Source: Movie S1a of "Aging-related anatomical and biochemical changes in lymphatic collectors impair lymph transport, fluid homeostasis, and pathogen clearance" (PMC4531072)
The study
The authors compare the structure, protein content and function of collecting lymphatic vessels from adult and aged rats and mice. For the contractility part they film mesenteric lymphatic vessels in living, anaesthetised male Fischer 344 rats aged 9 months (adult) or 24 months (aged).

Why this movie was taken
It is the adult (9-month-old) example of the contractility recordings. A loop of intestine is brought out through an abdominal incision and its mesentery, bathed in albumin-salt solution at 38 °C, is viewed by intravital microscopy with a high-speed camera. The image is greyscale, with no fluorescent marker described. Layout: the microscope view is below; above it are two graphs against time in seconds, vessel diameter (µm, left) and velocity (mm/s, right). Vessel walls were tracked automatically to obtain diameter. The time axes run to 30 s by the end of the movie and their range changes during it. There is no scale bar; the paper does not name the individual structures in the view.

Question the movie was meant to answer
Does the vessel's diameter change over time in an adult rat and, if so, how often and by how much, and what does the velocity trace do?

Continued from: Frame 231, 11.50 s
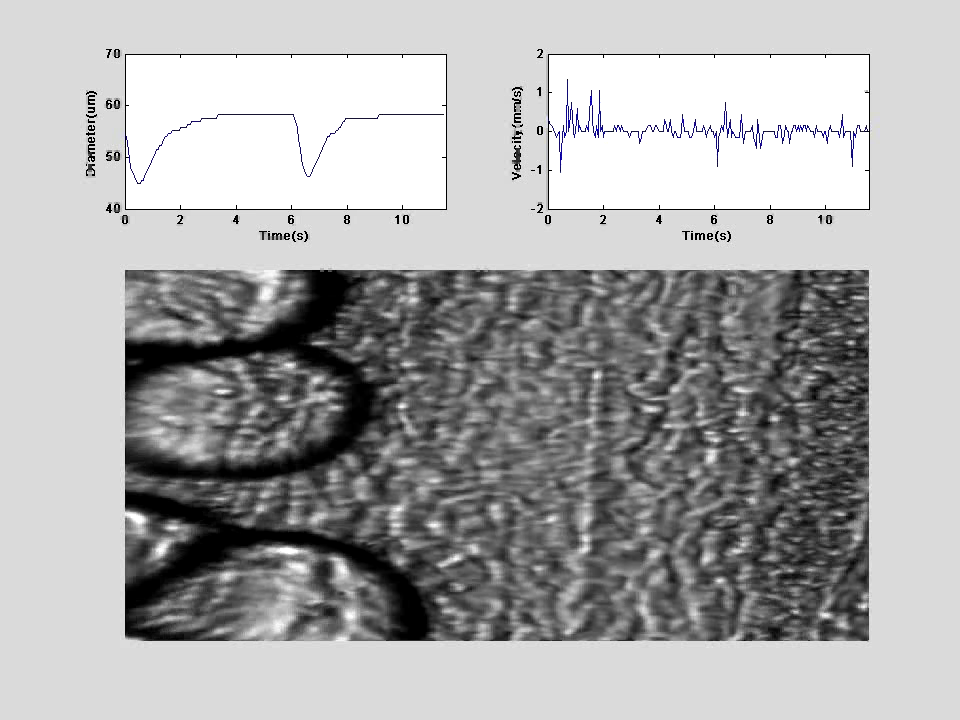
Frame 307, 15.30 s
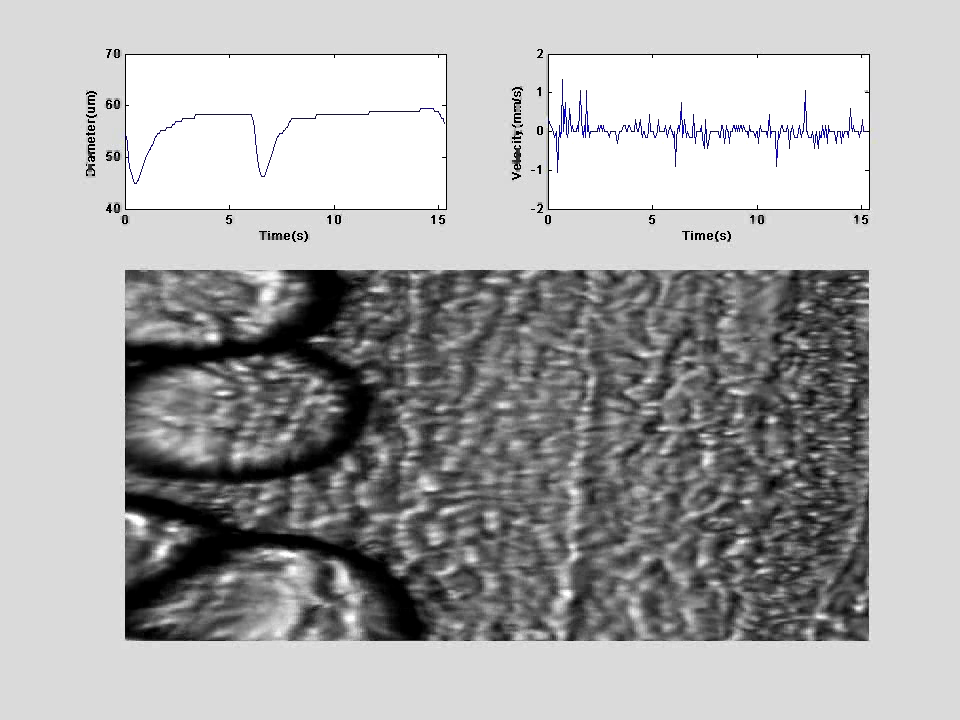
The lymphatic rests full for much longer and then begins its third contraction. Its tracked diameter creeps from 58.5 to about 59.5 µm by 14.1 s, then falls from about 14.8 s to 56 µm, an 11% loss of cross-section if round. The visible walls tell a shorter story: they hold still until about 15.1 s, then narrow their gap by about a tenth by 15.3 s. The trace's slow early decline therefore may come from another part of the tracked length or from tissue motion, rather than from slow shortening here.

The far wall bends inward more toward one end of the visible stretch than the other, and surrounding tissue on both sides is pulled along the vessel toward that leading end, opposite to the pull at the second beat. The contraction may be arriving from the other end this time, or a neighbouring segment may be pulling; conduction in either direction is known in rat mesenteric lymphatics (PMC12148206).

About 9 s separates this onset at the walls from the second, against roughly 6 s before, or about 7 beats per minute. The long rest thus did not come from a poorly filled vessel, and pacemaker timing probably varies for other reasons.

Velocity reaches about +1 mm/s at 12.3 s and +0.6 mm/s at 14.4 s while the walls are steady. No large negative spike accompanies this onset, weakening that link.

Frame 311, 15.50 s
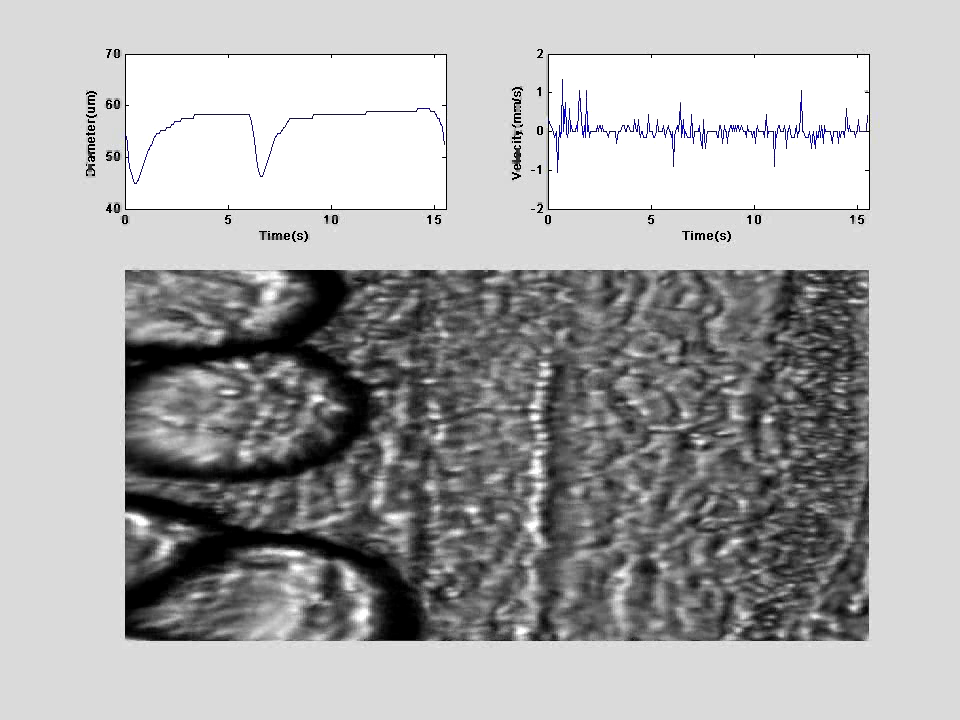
The lymphatic enters the steep phase of its third squeeze. Its visible walls close about 40% of their gap in 0.2 s, fastest in the first 0.1 s, which matches the second beat. The muscle here therefore shortened just as abruptly, despite the slow start of the trace. The tracked diameter falls only from about 56 to 52.5 µm, leaving roughly 22% less cross-section than at rest if round; its early lag behind the walls was present in the second beat too.

The slanted far wall straightens as its lagging stretch catches up within about 0.1–0.2 s, as expected if excitation spreads along the muscle from the end that moved first. The surrounding tissue is still displaced slightly toward that end and is drawn inward from both sides.

The far wall is bright and beaded again. Bulging circular muscle cells, folds or overlying tissue crowded against the wall could each look like this, and nothing here separates them.

Velocity rises to about +0.45 mm/s, as during the second squeeze, modestly favouring positive flow as ejection.

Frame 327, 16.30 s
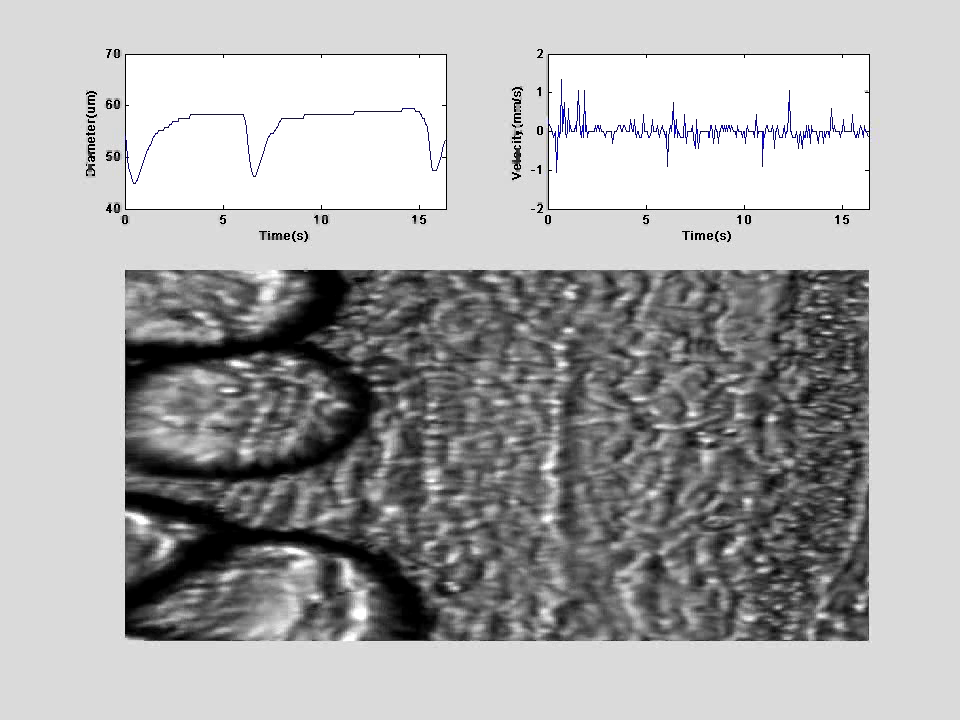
The lymphatic completes its third squeeze and is already refilling. Its tracked diameter falls from about 52.5 to 47.5 µm by roughly 15.75 s, then rises to about 53.5 µm. From rest it narrowed by about 20%, or 36% of cross-section if round, while the visible walls closed by slightly more than half, much as in the earlier beats. Measured at the walls, onset to minimum took about 0.6 s, close to the second beat's 0.5 s; only the trace makes this squeeze look twice as long. Early reopening is about as brisk as last time, so calcium removal and cross-bridge release seem similar.

The walls are closest at 15.65–15.9 s, matching the trace's minimum, so a fixed lag cannot explain the mismatch; perhaps they mark inner edges while tracking follows outer ones. The far wall stays beaded into early reopening, then partly fades and slants, perhaps because relaxation is uneven along the vessel.

Velocity stays near zero so far in this refill, so it has no repeatable signature in this measurement.

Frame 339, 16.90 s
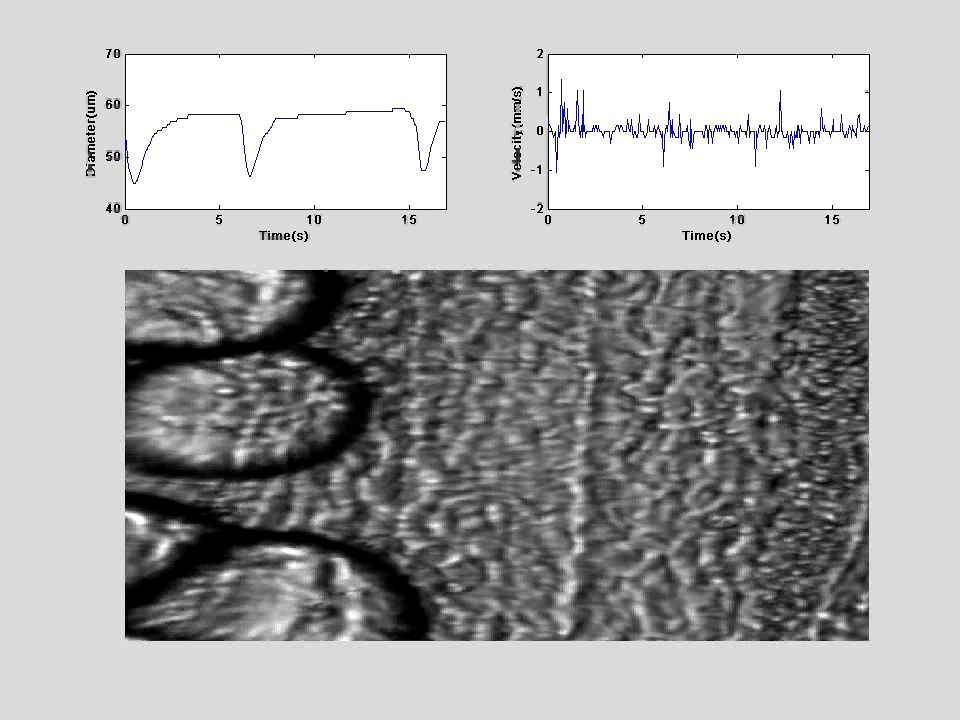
The lymphatic refills quickly from its third squeeze and then slows. Its tracked diameter rises from about 53.5 to 57 µm by roughly 16.6 s and stays there, regaining about 92% of its resting cross-section if round. The trace gets there sooner after the minimum than in the second beat, but the visible walls do not: a little over 1 s after each minimum they are similarly far apart. Muscle relaxation and inflow are therefore probably much the same from beat to beat.

The far wall moves outward quickly, then slows, and still drifts outward while the trace is flat, so the tracked plateau probably reflects limited resolution rather than a halt in filling. Part of this wall fades and returns as a continuous, slightly slanted line with its beads mostly gone, as expected when the shortened wall lengthens again, though focus may contribute.

Velocity reaches about +0.45 mm/s near 16.45 s, then settles near zero.

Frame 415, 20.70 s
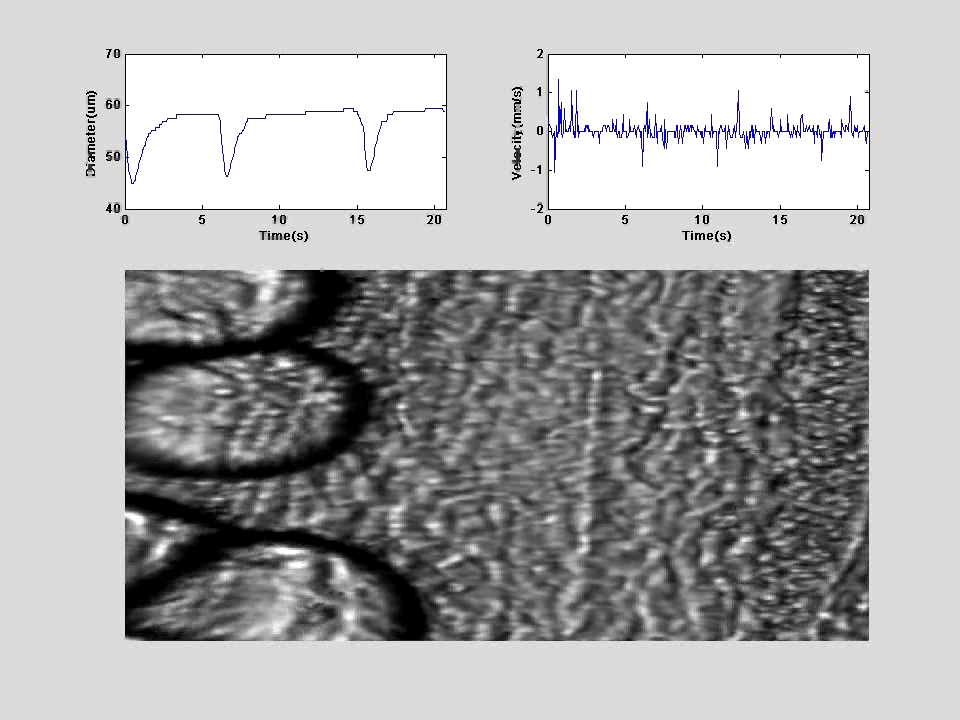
The lymphatic completes its third refill and rests full. Its tracked diameter climbs from about 57 to 58.5 µm by roughly 17.4 s, then in small steps to about 59.5 µm near 19.5 s. The visible walls settle at about the same separation as in the earlier rests, so the extra micrometre, two of the tracker's steps, is weak evidence that the vessel is fuller. Filling pressure and resting tone probably changed little.

The far wall shifts slightly outward and loses most of its slant by about 18.2 s, then moves hardly at all, as expected once wall tension balances lymph pressure. The trace dips by one small step at the end, too little to call a fourth beat nearly 6 s after the third began.

Velocity reaches about −0.75 mm/s near 17.7 s and +0.9 mm/s near 19.6 s without a local squeeze, again separating spikes from contraction. The texture between the walls stays fixed, as in the surrounding tissue, and no passing cell is visible at the second spike. In contrast, the granular band changes from frame to frame, supporting flowing red cells, and a narrower flickering channel crosses the adipocytes, probably a capillary. The movie can thus show moving cells where there are many, but shows none in this lymph.

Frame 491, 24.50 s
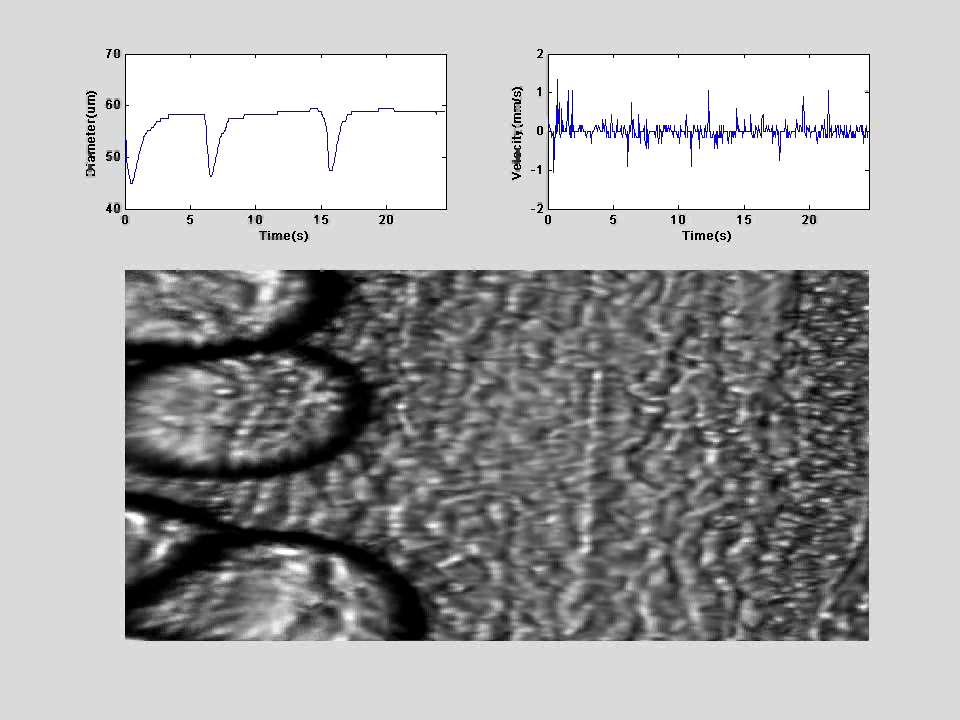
The lymphatic stays relaxed and full, with no clear fourth squeeze over 9 s after the third began. Its tracked diameter holds near 59 µm, and its far wall stays straight and in place. The small dip I saw at 20.7 s was a lasting one-step shift rather than the start of a beat. Another possible step down appears near the end, too small to separate a new onset from tracking resolution.

This is already the longest gap, after about 6 and 9 s, so the current rate is below about 6.5 beats per minute. The walls are as far apart as before the earlier beats, so a less stretched wall does not explain the longer wait. Weaker pacemaker depolarisation, perhaps under nitric oxide, could explain this, but so could ordinary irregularity over so few beats.

Velocity spikes to about +1 mm/s near 21.5 s while the wall is still, then hovers near zero, so this spike too came without local pumping.

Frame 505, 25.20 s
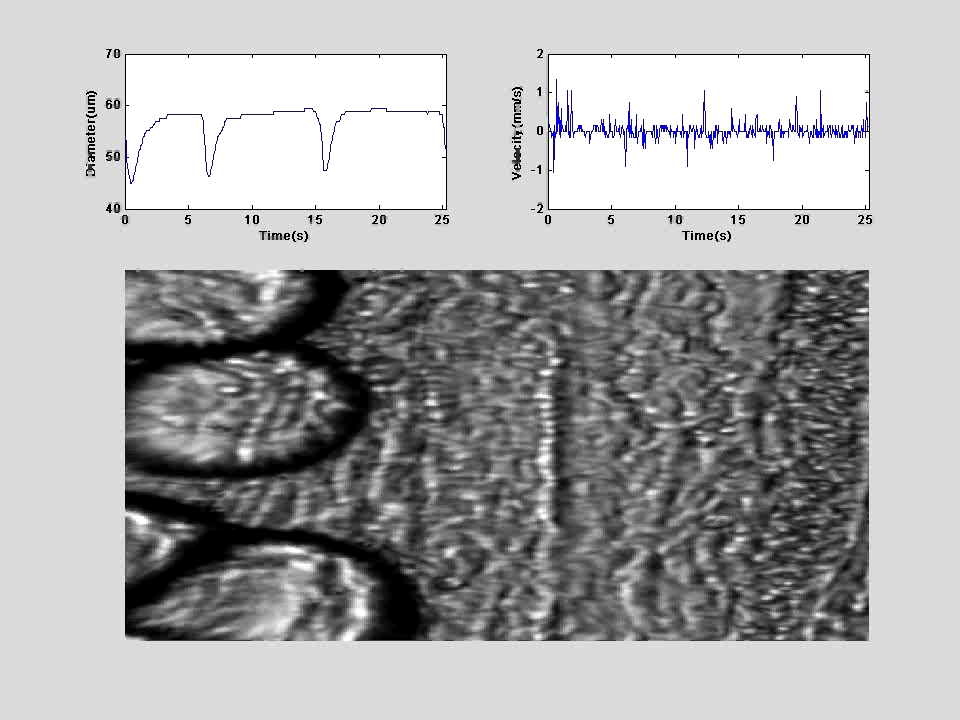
The lymphatic begins its fourth contraction abruptly. Its tracked diameter stays near 59 µm until about 24.9 s, then falls to about 51 µm by 25.2 s, losing roughly a quarter of its cross-section if round. The visible walls close about 40% of their gap in the last 0.2 s, at nearly the pace of the second and third beats, so a long rest changes when the muscle fires but not how fast it shortens. The small dip at 24.5 s reversed, so it was tracker resolution.

About 10 s separates this onset from the third, or 6 per minute. Intervals of roughly 6, 9 and 10 s suggest slowing pacemaker depolarisation, though three intervals cannot exclude irregularity.

The tissue around the vessel is tugged along it the same way as at the second beat and opposite to the third. The tug has therefore alternated from beat to beat, perhaps because contraction waves arrive from different ends or because neighbouring segments take turns to lead. The far wall moves inward with a slight kink, then straightens, brightens and becomes beaded as shortening deepens.

Velocity reaches about +0.75 mm/s early in the squeeze, modestly favouring ejection, although similar spikes occurred at rest.

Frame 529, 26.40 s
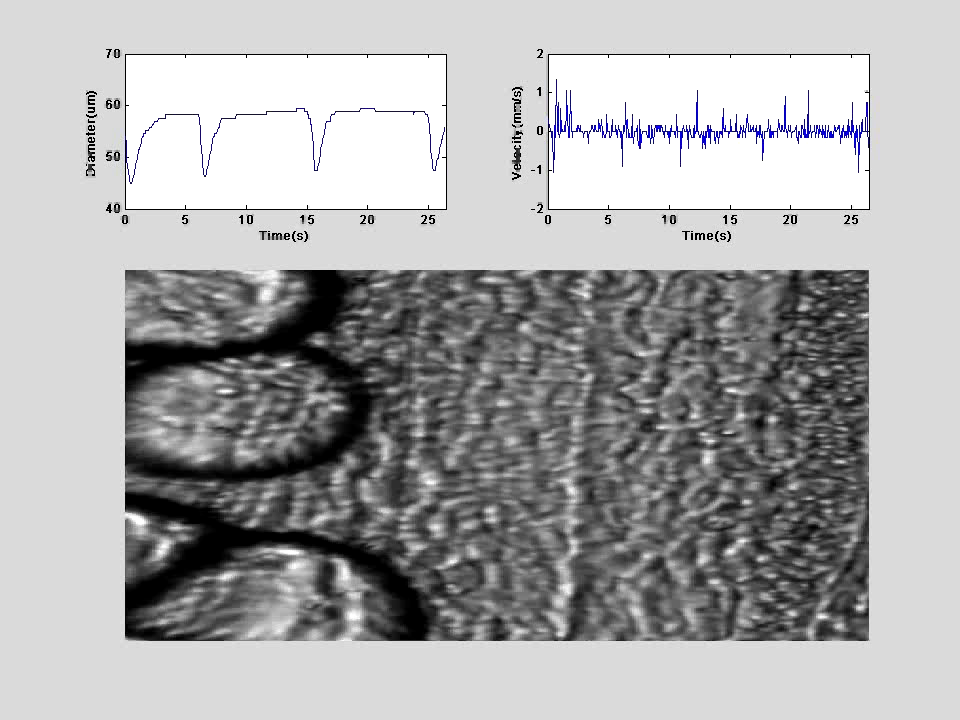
The lymphatic completes its fourth squeeze and is well into refilling. Its tracked diameter bottoms out near 47.5 µm at about 25.5 s, then rises to about 56 µm, regaining roughly 90% of its resting cross-section if round. From rest it narrowed by about 19.5%, or 35% of cross-section, while the visible walls again closed by about half. The longer rest therefore brought no stronger contraction, and depth varies far less than timing. Pacemaking is probably irregular while the muscle's force stays nearly constant.

Reopening takes about 0.9 s, much like the third beat, so calcium removal appears repeatable. The far wall is most strongly beaded near minimum, then moves outward, loses its beads and becomes slanted. A slant also appeared during the third refill, supporting uneven relaxation along the vessel.

Velocity reaches about −1 mm/s near minimum, as in the first beat, and +0.75 mm/s near 26.3 s as the vessel refills. Brief backflow as pressure falls before a valve closes, then inflow, could produce this pair, but no valve is visible, the second and third beats lack the pattern, and similar spikes occurred at rest.

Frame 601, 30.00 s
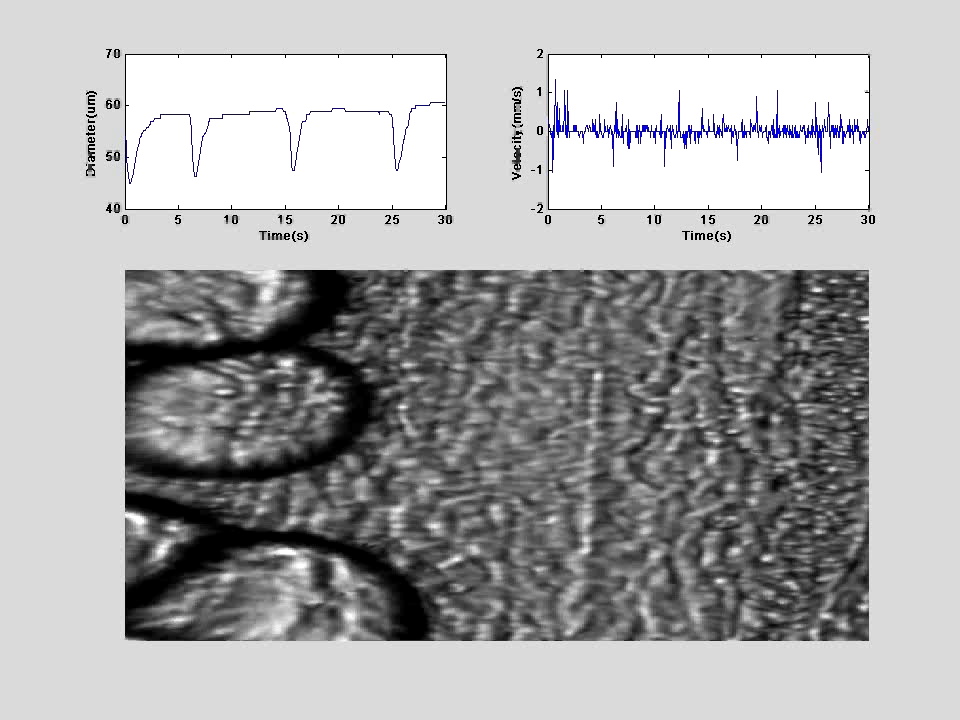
The lymphatic completes its fourth refill and rests full. Its tracked diameter climbs from about 56 to 59.5 µm by roughly 27 s, then steps up to 60 and finally 60.5 µm, while the far wall moves outward, loses most of its slant and stays put. No fifth squeeze appears about 5 s after the fourth began.

By the trace, resting diameter has crept from 58.5 to 60.5 µm and the minimum from about 45 to 47.5 µm. The visible walls do not follow: at the end they rest no farther apart than during the earlier pauses, and their closest approach was nearly the same in all four beats. Drift of the tracked edges is therefore likelier than dilation from higher filling pressure or falling muscle tone.

Over 30 s, four squeezes narrow the tracked diameter by about 20–23%, and the gap between the visible walls by about half, at roughly 7 per minute. Such repeatable depth with intervals of about 6, 9 and 10 s suggests that the pacemaker varies more than the muscle's response. Velocity mostly stays within ±0.3 mm/s, with brief spikes near ±1 mm/s. These occur during both beats and rest, so net pumping cannot be judged from them.

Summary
The collecting lymphatic works as a slow, intermittent pump. In other work, lymphatic muscle cells act as their own pacemaker (PMC12425481): depolarisation lets calcium in, the circular muscle shortens and squeezes lymph past one-way valves, and relaxation lets the segment refill. No valve or calcium signal is visible here.

The vessel is already contracting when the recording starts and is narrowest near 0.5 s. It reopens over several seconds and rests from 3.35 s. Its walls close again from about 6.05, 15.1 and 25 s. Each squeeze is quick, about 0.5–0.6 s from the walls' first movement to their closest approach, with the fastest closure within 0.1 s. Most refilling follows within 1–2 s, probably as muscle tension fades, then slows as the stretched wall resists filling. Tissue on both sides is drawn slightly toward the vessel at each beat, which supports a local squeeze. Depth, speed and refilling are nearly alike in every beat, while the pauses differ, so timing varies more than the muscle's response. The trace drifts up by about 2 µm, but the visible walls return to the same spacing, so real dilation is doubtful.

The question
Yes: the adult vessel's diameter changes rhythmically. Four squeezes appear in 30 s (the first already under way), with minima about 6, 9 and 10 s apart, or roughly 7 per minute. Each narrows the tracked diameter by about 20–23%, from 58.5–59.5 to 45–47.5 µm, or 35–41% of cross-section if round. The visible walls close by about half, so the true change in the lumen may be larger. The traces at 5.2, 11.5, 16.9 and 30 s show the rhythm.

Velocity mostly stays within ±0.3 mm/s, one or two of its 0.15 mm/s steps, with brief spikes near ±1 mm/s during both beats and rest and no repeatable pattern. The movie answers clearly for rhythm, less surely for amplitude, and only partly for velocity: flow direction is unmarked, and net transport cannot be judged. It shows nothing about ageing.

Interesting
1. The surrounding tissue is tugged along the vessel one way at the first and third squeezes and the other way at the second and fourth. At the third, the far wall moves first at the end toward which the tissue is pulled. The alternation is small but clear; the cause is a guess. Contraction waves may arrive from opposite ends, as rat mesenteric lymphatics allow (PMC12148206). A longer view at a higher frame rate, including valves, would test this.

2. The visible walls close by about half while the trace reports a fifth, and the trace of the third beat starts to fall about 0.3 s before these walls move. The mismatch is certain. The trace may follow outer edges, with the wall thickening inward, or average a longer stretch. Labelled inner and outer wall, tracked separately, would decide.

3. Velocity spikes appear while the pattern between the walls stays fixed and no cell is seen passing, although red cells in the neighbouring vessel flicker plainly. In other work, velocity in such vessels is obtained by correlating the movement of sparse lymphocytes (PMC8357335), so some spikes may be noise. Cells too faint or fast to see at this frame rate remain possible. Tracer particles in the lymph would test it.

